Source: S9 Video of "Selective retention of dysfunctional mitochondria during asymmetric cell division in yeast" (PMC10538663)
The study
The authors use a matrix-targeted enzyme, D-amino acid oxidase (Su9-DAO), which makes hydrogen peroxide inside mitochondria when D-alanine is supplied, and examine how mitochondria are passed on when Saccharomyces cerevisiae divides.

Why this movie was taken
It shows living homozygous diploid Δdnm1 Δfzo1 cells, made by mating two haploid strains. These mutants are blocked in mitochondrial fission and fusion, so the two labels should not mix. Green: mtGFP, in mitochondria from the parent preloaded with Su9-DAO. Magenta: mtERFP, in mitochondria from the parent without Su9-DAO. Glucose stopped synthesis of the markers and the enzyme before 100 mM D-alanine was added; a companion movie uses L-alanine as control. Single panel; deconvolved z stacks (0.5 µm steps) every 3 min for 120 min, played at 2 time points per second, 30°C. Transmitted-light (DIC) images were taken at the beginning and end. The two frames seen show no printed clock, labels or scale bar.

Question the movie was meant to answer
Where do the green and magenta mitochondria go over time as the cell grows and divides?

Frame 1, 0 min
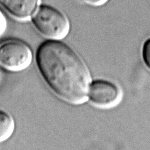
A budding yeast mother cell is building a daughter, and the question is which of its two mitochondrial populations it will hand over. Mitochondria cannot be made from scratch, so each bud must inherit some. In other work, the myosin Myo2 hauls them along actin cables through the bud neck, using adaptors such as Mmr1, while Num1 tethers others to the mother's cortex. This diploid carries mitochondria from both haploid parents. Without Fzo1 they cannot fuse, and without Dnm1 fission is blocked, so matrix proteins should stay where they began: mtGFP with the Su9-DAO mitochondria, mtERFP with the enzyme-free ones. D-alanine lets the oxidase make hydrogen peroxide inside the mtGFP-marked matrix, testing whether locally stressed organelles are inherited differently within a shared cytoplasm, although peroxide could leak between them.

The large, ellipsoidal mother already bears a medium-sized bud near one end, joined through a narrow neck, so polarized growth, and probably mitochondrial delivery, began before filming. The mother's smooth outline and textured cytoplasm give no sign of lysis. This transmitted-light view shows cell shape but does not identify mitochondria, so neither the starting distribution of the two populations nor any peroxide damage can be judged yet.

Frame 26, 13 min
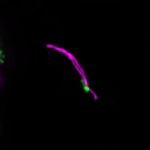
The mother is already passing enzyme-free mitochondria to her daughter as fluorescence imaging begins, while the Su9-DAO organelles stop at the doorway. This is the first of 41 time points, 3 min apart, so it belongs with the opening outline. The labels also count that held still, so my times from here are minutes of imaging, starting at 0.

An mtERFP-marked tubule runs from the mother's far pole along one side of her cortex, and a thin strand of it continues through the neck into the near part of the bud. Its stretched shape would fit Myo2 pulling the bud end along actin while the mother's cortex, probably through Num1, holds the rest. Partway along it splits into two parallel strands, either a loop or two tubules side by side.

The mtGFP mitochondria, much the smaller population here, form a compact clump at the mother's side of the neck, with a short tail pointing back. They could be retained there or simply waiting to enter; peroxide may have compacted them, but their shape before D-alanine is unknown. The labels overlap only where the organelles touch, consistent with blocked fusion. The tubule entered before imaging began.

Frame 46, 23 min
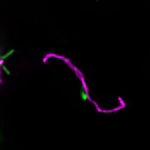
The daughter is taking in much more of the enzyme-free mitochondrion, while the Su9-DAO organelles have not followed. The mtERFP tubule advanced most quickly in the first 3 min, crossing much of the bud, and by 12 min of imaging about a third of the visible mtERFP lies in the bud. Its bud portion then swept sideways and now runs along the opposite side, its end hooked back. This would fit Myo2 pulling along actin cables and then capture at the bud cortex, though neither is labelled.

The mother keeps her share. At about 6 min her end of the tubule reached right round the far pole and partway down the opposite cortex, then drew back over the next two time points, so that end is not rigidly fixed although it still lies at the pole. The bud part lengthened without an equal loss from the mother, probably by drawing out slack from the doubled stretch, by thinning, or both; slack was probably present at the far end too. With Dnm1 absent, it has not visibly been cut.

The mtGFP clump stays on the mother's side as its neighbour slides past, so the neck is open to mitochondria. That favours retention or poor transport over simple waiting, but peroxide damage, tethering and its bulky shape remain possible causes.

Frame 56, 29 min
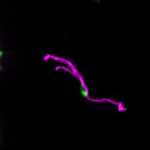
The daughter is holding her share of enzyme-free mitochondria rather than visibly gaining more, and is rearranging it. The mtERFP tubule left its curved path along the bud's side within one imaging step, briefly showed short side bumps, then settled into a straighter strand from the neck to a compact knot deep in the bud. This would fit continued Myo2 pulling and gathering at the distal cortex, although a tubule released from the side and pulled taut could look the same.

In the mother, the doubled stretch has opened into a fork, with one arm at the far pole and a shorter arm ending freely in the cytoplasm. A simple closed loop is therefore less likely than a branch or a second tubule lying alongside, and my idea that its slack fed the bud is weaker.

The mtGFP clump remains at the mother's side of the neck through this remodelling, strengthening the case for retention or poor transport without showing that peroxide is the cause.

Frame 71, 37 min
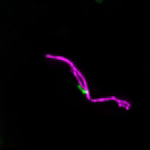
The mother still keeps the Su9-DAO mitochondria at her side of the neck, while the enzyme-free network goes on remodelling on both sides. In the daughter, the compact mtERFP knot has opened into several short, fine strands near the distal end, and the stalk behind it looks somewhat brighter. Several Myo2 or cortical attachment points pulling on one branched end could spread it this way, and a little more mitochondrion may have slipped in, although the tubule's reach has barely changed.

In the mother, the free arm swung back against its neighbour within one imaging step, and the strands now part nearer the neck, enclosing a narrow gap. Since that arm was recently free, this is better read as flexible tubules lying together than as a ring re-formed by fusion. Its end may since have slid toward the neck.

The mtGFP tail has swung away from the tubule, but the clump stays in place, as if held at its neck-facing end. Overlap remains confined to that contact, so contact alone has neither mixed the matrices nor carried the clump through.

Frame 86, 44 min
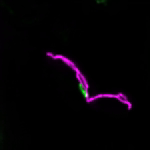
The mother still holds back the Su9-DAO mitochondria, but they are being drawn out rather than sitting as an inert clump. The mtGFP mass kept its shape at first, then in the last step became a slimmer strand along the mtERFP tubule, with its leading end closer to the neck bend. Weak Myo2 pulling against a tether could do this, as could passive drag from the neighbouring tubule. It has not entered the bud, and one step does not establish the start of transport.

At the mother's far pole, the enzyme-free mitochondria briefly splayed into two tips before closing up again. At least two strands or branches therefore reach there, which weakens my suggestion that the free arm had slid toward the neck.

In the daughter, the fine mtERFP strands regrouped into a small loop or crossing with a hooked tip, while the stalk bowed between neck and tip. The tubule's reach changed little, so this looks like repositioning between the neck and distal attachments rather than much new delivery.

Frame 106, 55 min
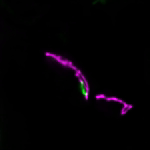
Mother and daughter have probably divided, fixing the unequal inheritance: the daughter has about a third of the visible mtERFP signal, while all visible Su9-DAO mitochondria stay in the mother. The mtERFP tubule was continuous through the neck at 36 min of imaging and broken there by 39 min. Its bud-side end then swung freely, the stalk arching before straightening, and ended farther from the neck, while the mother's end barely moved. That independent motion argues for a real cut rather than a bridge too thin to see.

With Dnm1 absent, the likeliest cutter is cytokinesis: in other work, the mitochondrion of Δdnm1 cells stays one continuous body until cytokinesis (PMC10783438), whose actomyosin ring and septum close the neck. Ring and septum are unlabelled here, so tension snapping the tubule remains possible.

The mtGFP strand thickened and slimmed again without advancing, so its earlier stretching was not the start of transport. It now touches mtERFP at both ends, still unmixed between. Whether peroxide caused the retention needs the L-alanine control.

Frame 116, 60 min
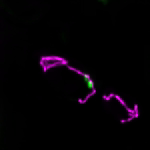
Mother and daughter are swinging into a new alignment, and each is rearranging its own enzyme-free mitochondria, which strengthens the case that the tubule was severed at the neck. Between 48 and 54 min of imaging the line from the mother's far-pole bundle to her mtGFP clump turned by about 20°, and the daughter's mitochondria moved with the division site. This is probably the mother cell turning beside a newly separated daughter, so positions are best read against the cells' own poles.

The mother's mtERFP end first hooked back, then reached past the mtGFP clump and turned sharply away from the daughter, probably following the mother's neck-side cortex. The doubled stretch beside the clump became a single visible strand as this happened, so a folded arm may have straightened to supply the length, without new growth. Renewed Myo2 transport after division could pull it, though elastic recoil is also possible.

At the mother's far pole, the bundled strands spread into a fan with its tips apart, confirming several strands or branches there. In the daughter, the distal loop opened into divergent arms, as several cortical or motor attachments could produce.

The mtGFP mitochondria shortened again into a compact mass with a faint tail. They remain in the mother, touching mtERFP but unmixed, and were not carried along by its moving tip.

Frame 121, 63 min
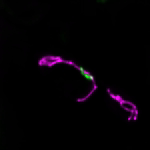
The mother is still turning relative to her first outline, and much of the apparent retreat of her Su9-DAO mitochondria is the cell's own rotation. The far-pole bundle, the mtGFP strand and the daughter's mtERFP all swing together. Beyond that, the mtGFP strand drew out and bent, and its centre came slightly nearer the far pole, by well under a tenth of the mother's length. A small retreat from the division site is therefore likely, but it says little about whether the organelles are anchored. They still touch the enzyme-free strand at both ends without mixing, so the neighbour may have dragged them.

The mother's mtERFP tip barely moved, but its hook straightened and the tubule behind it became a smooth arc, as if tightened between a held tip and the far-pole bundle, whose fan has narrowed. Tethering by Num1 is possible but unlabelled.

In the daughter, the cut end swung and the stalk became shorter and thicker. Two strands now part and meet around a gap, with the distal arms drawn together, so this is probably folding and rebundling rather than fusion.

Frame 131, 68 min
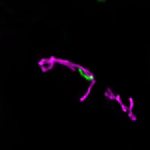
The mother keeps her Su9-DAO mitochondria where they lay after she turned, a steady distance from her far pole over the last two time points. The mtGFP strand first bunched toward its neck-facing end, then drew out into a slim arc. Its rear end now stands off the mtERFP tubule while the neck-facing end stays in contact, so this end may be the more firmly held, by an adhesion or a shared tether.

In the mother, an enzyme-free arm swung out from the far-pole bundle in the last step, ending freely just short of the mtGFP strand. The tubule beyond that strand became shorter and thicker, as would follow from lost tension or Myo2 letting go.

In the daughter, the mtERFP gap closed while a distal ring appeared, and the ring then opened into separate arms joined by a faint link. Such rapid reversal without Fzo1 supports folding and crossing over fusion. The faint link gives no firm evidence of a break.

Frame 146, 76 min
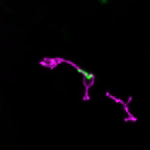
The mother still retains her Su9-DAO mitochondria, and the daughter has gained none. The mtGFP strand curled into a small ring with a tail for two time points, then opened into a hooked strand lying along the mtERFP tubule. Oxidative stress can change mitochondrial shape in other cells, but such quick opening fits a flexible strand folding on itself. Its overlap with mtERFP grew as it lay down, yet mtERFP-free stretches persist, so contact rather than fusion explains it.

Around this ring, the mother's enzyme-free tubule parted into two dimmer strands that rejoin near the tip, which now ends in two feet. They were probably bundled before, or the free arm seen at 63 min of imaging slid past. The thickening I attributed to lost tension may therefore have been bundling.

In the daughter, the mtERFP arms lay parallel, then zipped together into a Y with a splayed distal foot. Branches repeatedly separating and rebundling, perhaps through shifting motor or cortical attachments, would explain this without fission or fusion.

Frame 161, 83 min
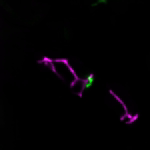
The mother is spreading her enzyme-free mitochondria back through her own cytoplasm, while the Su9-DAO mitochondria stay near the division site. The mtERFP loop first narrowed around the mtGFP strand. Within one step a long, thin arm then ran from its tip back toward the far pole, and by the next it was gone, leaving the corner it had turned on nearly in place. Motor pulling along actin from a held corner could do this, and the arm may then have recoiled or folded away. Two shorter free arms now project, one from the tubule and one from the loosened far-pole bundle; their link to the lost arm is unclear.

The mtGFP strand's rear end swung off the tubule while its neck-facing end hardly moved, supporting a firmer hold there. Their overlap shrank as they separated, confirming contact without matrix mixing.

In the daughter, the side arm folded into the distal bundle, which compacted and then splayed into short arms, again suggesting shifting attachments.

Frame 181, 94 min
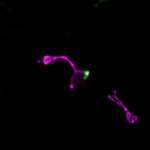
The mother still retains all visible Su9-DAO mitochondria, now compacted beside an enzyme-free mitochondrion that is flattening, nearly an hour after the probable division. The mtGFP strand briefly laid its tail along the tubule, then gathered into a round head with a short tail, slightly farther from the daughter. The mtERFP limb beside it lengthened, then curved round until it nearly met its neighbour, and from about 87 min of imaging a faint, even mtERFP signal fills the space between them while the limb itself dims. The limbs are therefore probably the thick rim of a thin sheet or cup, perhaps pressed against a vacuole or the nucleus, rather than separate arms. The overlap at the mtGFP head intensified at this rim, but the adjoining tubule lacks mtGFP and part of the tail lacks mtERFP, so matrix mixing is not indicated.

At the far pole, the mother's free mtERFP arm curled into a ring that tightened against the bundle, probably by folding. A tip beyond it now looks detached, but a link too thin to see is likelier without Dnm1.

In the daughter, the stalk's cut end opened into two tips, closed, then parted again farther along. I treated this stalk as a single tubule; it probably contains two bundled strands or branches.

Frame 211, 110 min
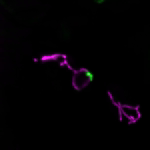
The mother still retains all visible Su9-DAO mitochondria, while her enzyme-free mitochondrion keeps the flattened form it took by about 87 min of imaging, longer than earlier folds lasted. Its rim has brightened into a nearly closed ring, and weaker mtERFP persists within, as expected of a sheet or cup with a thick edge. It may wrap a vacuole or the nucleus, neither of which is labelled. Without Dnm1 to divide it, a broad mitochondrion could persist, though why this one flattened is unknown.

The mtGFP mitochondria briefly hung from the ring's daughter-facing side, returned inward, then settled along its edge. Such sliding weakens the idea of a firm anchor at one end; the neighbouring rim may be what holds them. Most of the rim lacks mtGFP, so the matrices remain unmixed.

At the far pole, the seemingly detached tip visibly rejoined the bundle before separating again, supporting a thin link.

In the daughter, the stalk's tips zipped together and the distal knot compacted. Within one step the stalk's distal half then parted into a broad loop, which became divergent arms, confirming bundled strands pulled apart, probably by shifting attachments.

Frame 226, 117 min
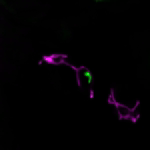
The mother is opening out her flattened enzyme-free mitochondrion while her Su9-DAO mitochondria stay behind, still in her compartment. The rim's daughter-facing side dimmed first, although faint mtERFP still filled the space behind it. A bright tip then appeared beyond the mtGFP tail and lengthened toward the division site, joined to the arc only by a very faint thread. At the last time point the interior signal has gone and the opposite limb ends freely. The sheet therefore probably drew back into tubules, and Myo2 pulling on one edge could have drawn it open.

The mtGFP strand drew out slightly, then regained its round head and tail without following that tip. It stayed as the rim opened, which weakens my idea that the rim held it, and its reduced overlap with mtERFP again shows contact without mixing.

At the far pole, the bundle parted around a gap, and its outlying tip was briefly joined by a visible strand, supporting a thin link. In the daughter, the stalk gathered into a knot, then reopened into crossing strands within two steps; no mtGFP is visible there.

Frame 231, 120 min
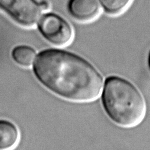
The mother has begun another round of division, budding at the pole opposite her first daughter, as diploid yeast often do. A smaller bud now sits there across a narrow neck; transmitted light was not recorded in between, so its emergence time is unknown. The first daughter has a full, rounded outline, roughly twice its starting area, and a distinct boundary with the mother, supporting the earlier division, although the two still touch. The mother's long axis has turned by about 25° since the first outline. Budding and smooth outlines show that she survived the treatment.

The last mitochondrial image, at 120 min of imaging, belongs with this outline. The mtERFP far-pole bundle and its outlying tip lie just inside the new neck, with none visible in the bud, while the mtGFP strand lies nearer the first daughter. The enzyme-free population is therefore nearer to be inherited next. The far-pole remodelling I attributed to unspecified attachments may partly reflect Myo2 transport toward this bud, which also weakens Myo2 as the force pulling a tip toward the old division site.

Across one division, the daughter received only visible enzyme-free mitochondria. In the companion L-alanine cell, which makes no extra peroxide, mtGFP entered the bud and reached the daughter, so the difference fits an effect of peroxide, though one cell of each kind cannot establish it.

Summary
A budding yeast must give each daughter some mitochondria, because they cannot be made afresh. In other work, Myo2 pulls them along actin into the bud while tethers such as Num1 keep some in the mother. Here, blocked fusion and fission kept the two parental populations distinguishable. Times below are minutes of fluorescence imaging, counted in 3-min steps; the labels also count the held opening still, so they run up to 13 min later early on. At 0 min an enzyme-free mtERFP tubule already reached into the bud, and by 3 min it crossed much of it while still reaching the mother's far pole. The Su9-DAO mitochondria, a small mtGFP-marked mass, stayed on the mother's side of the neck. Between 36 and 39 min the tubule broke at the neck, probably by cytokinesis, leaving the daughter about a third of the visible mtERFP, and the two parts then moved independently. Soon afterwards, mainly between 48 and 57 min, the mitochondrial array turned, probably with the mother cell, which carried the mtGFP mass with it. Both cells kept folding, splaying and rebundling their mtERFP strands, and from about 87 min one part in the mother became a flattened sheet or cup with a bright rim, which opened again by 120 min. The mtGFP mass shifted, stretched and compacted, but it never visibly entered the daughter. By the end the mother carried a second bud at her opposite pole, showing that she survived and resumed division.

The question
The enzyme-free mitochondria were shared between mother and daughter, while all visible Su9-DAO mitochondria stayed in the mother. The movie answers this clearly for one cell and one division: 0 min gives the starting distribution, 27 min shows mtERFP crossing the neck beside retained mtGFP, 57 and 81 min show the same distribution after the break, and the final outlines show the separate cells. The second bud held no visible labelled mitochondria at 120 min, so its inheritance is unknown. Passage of the neighbouring tubule shows the neck was open. In the companion L-alanine diploid, mtGFP ran through the neck beside mtERFP and reached the daughter, and the L-alanine zygote also passed mtGFP to its bud, whereas the D-alanine zygote kept it behind. This pattern fits retention caused by peroxide, but four single examples do not prove it.

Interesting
1. The neck-spanning tubule broke without Dnm1. The break is well supported; its cause is not, although Δdnm1 mitochondria are known to stay continuous until cytokinesis (PMC10783438). Labelling the actomyosin ring, septum and mitochondrial membranes, then delaying cytokinesis, would separate septum cutting from tension.

2. The Su9-DAO population covered only about a tenth of the area of its neighbour, against a third to a half in the L-alanine diploid. Small size or chance, rather than damage, could therefore contribute to its absence from this daughter; marker loss could exaggerate the difference. I am fairly sure of the disparity, not its consequence. Matching starting amounts, swapping the fluorescent proteins and recording membrane potential and Myo2 or Mmr1 on each population would test this. In other work, fitter mitochondria move into buds more readily (PMC5766657).

3. Enzyme-free strands gathered and splayed at the far pole, where the second bud later appeared. They lay there from the first image, so an existing hold, such as the Mfb1 tether known at the mother's tip (PMC5766657), may explain it as well as new Myo2 transport. Confidence is low because bud emergence was unseen. Continuous bud-site imaging with labelled actin and Myo2, plus mfb1 and conditional Myo2 mutants, would tell.

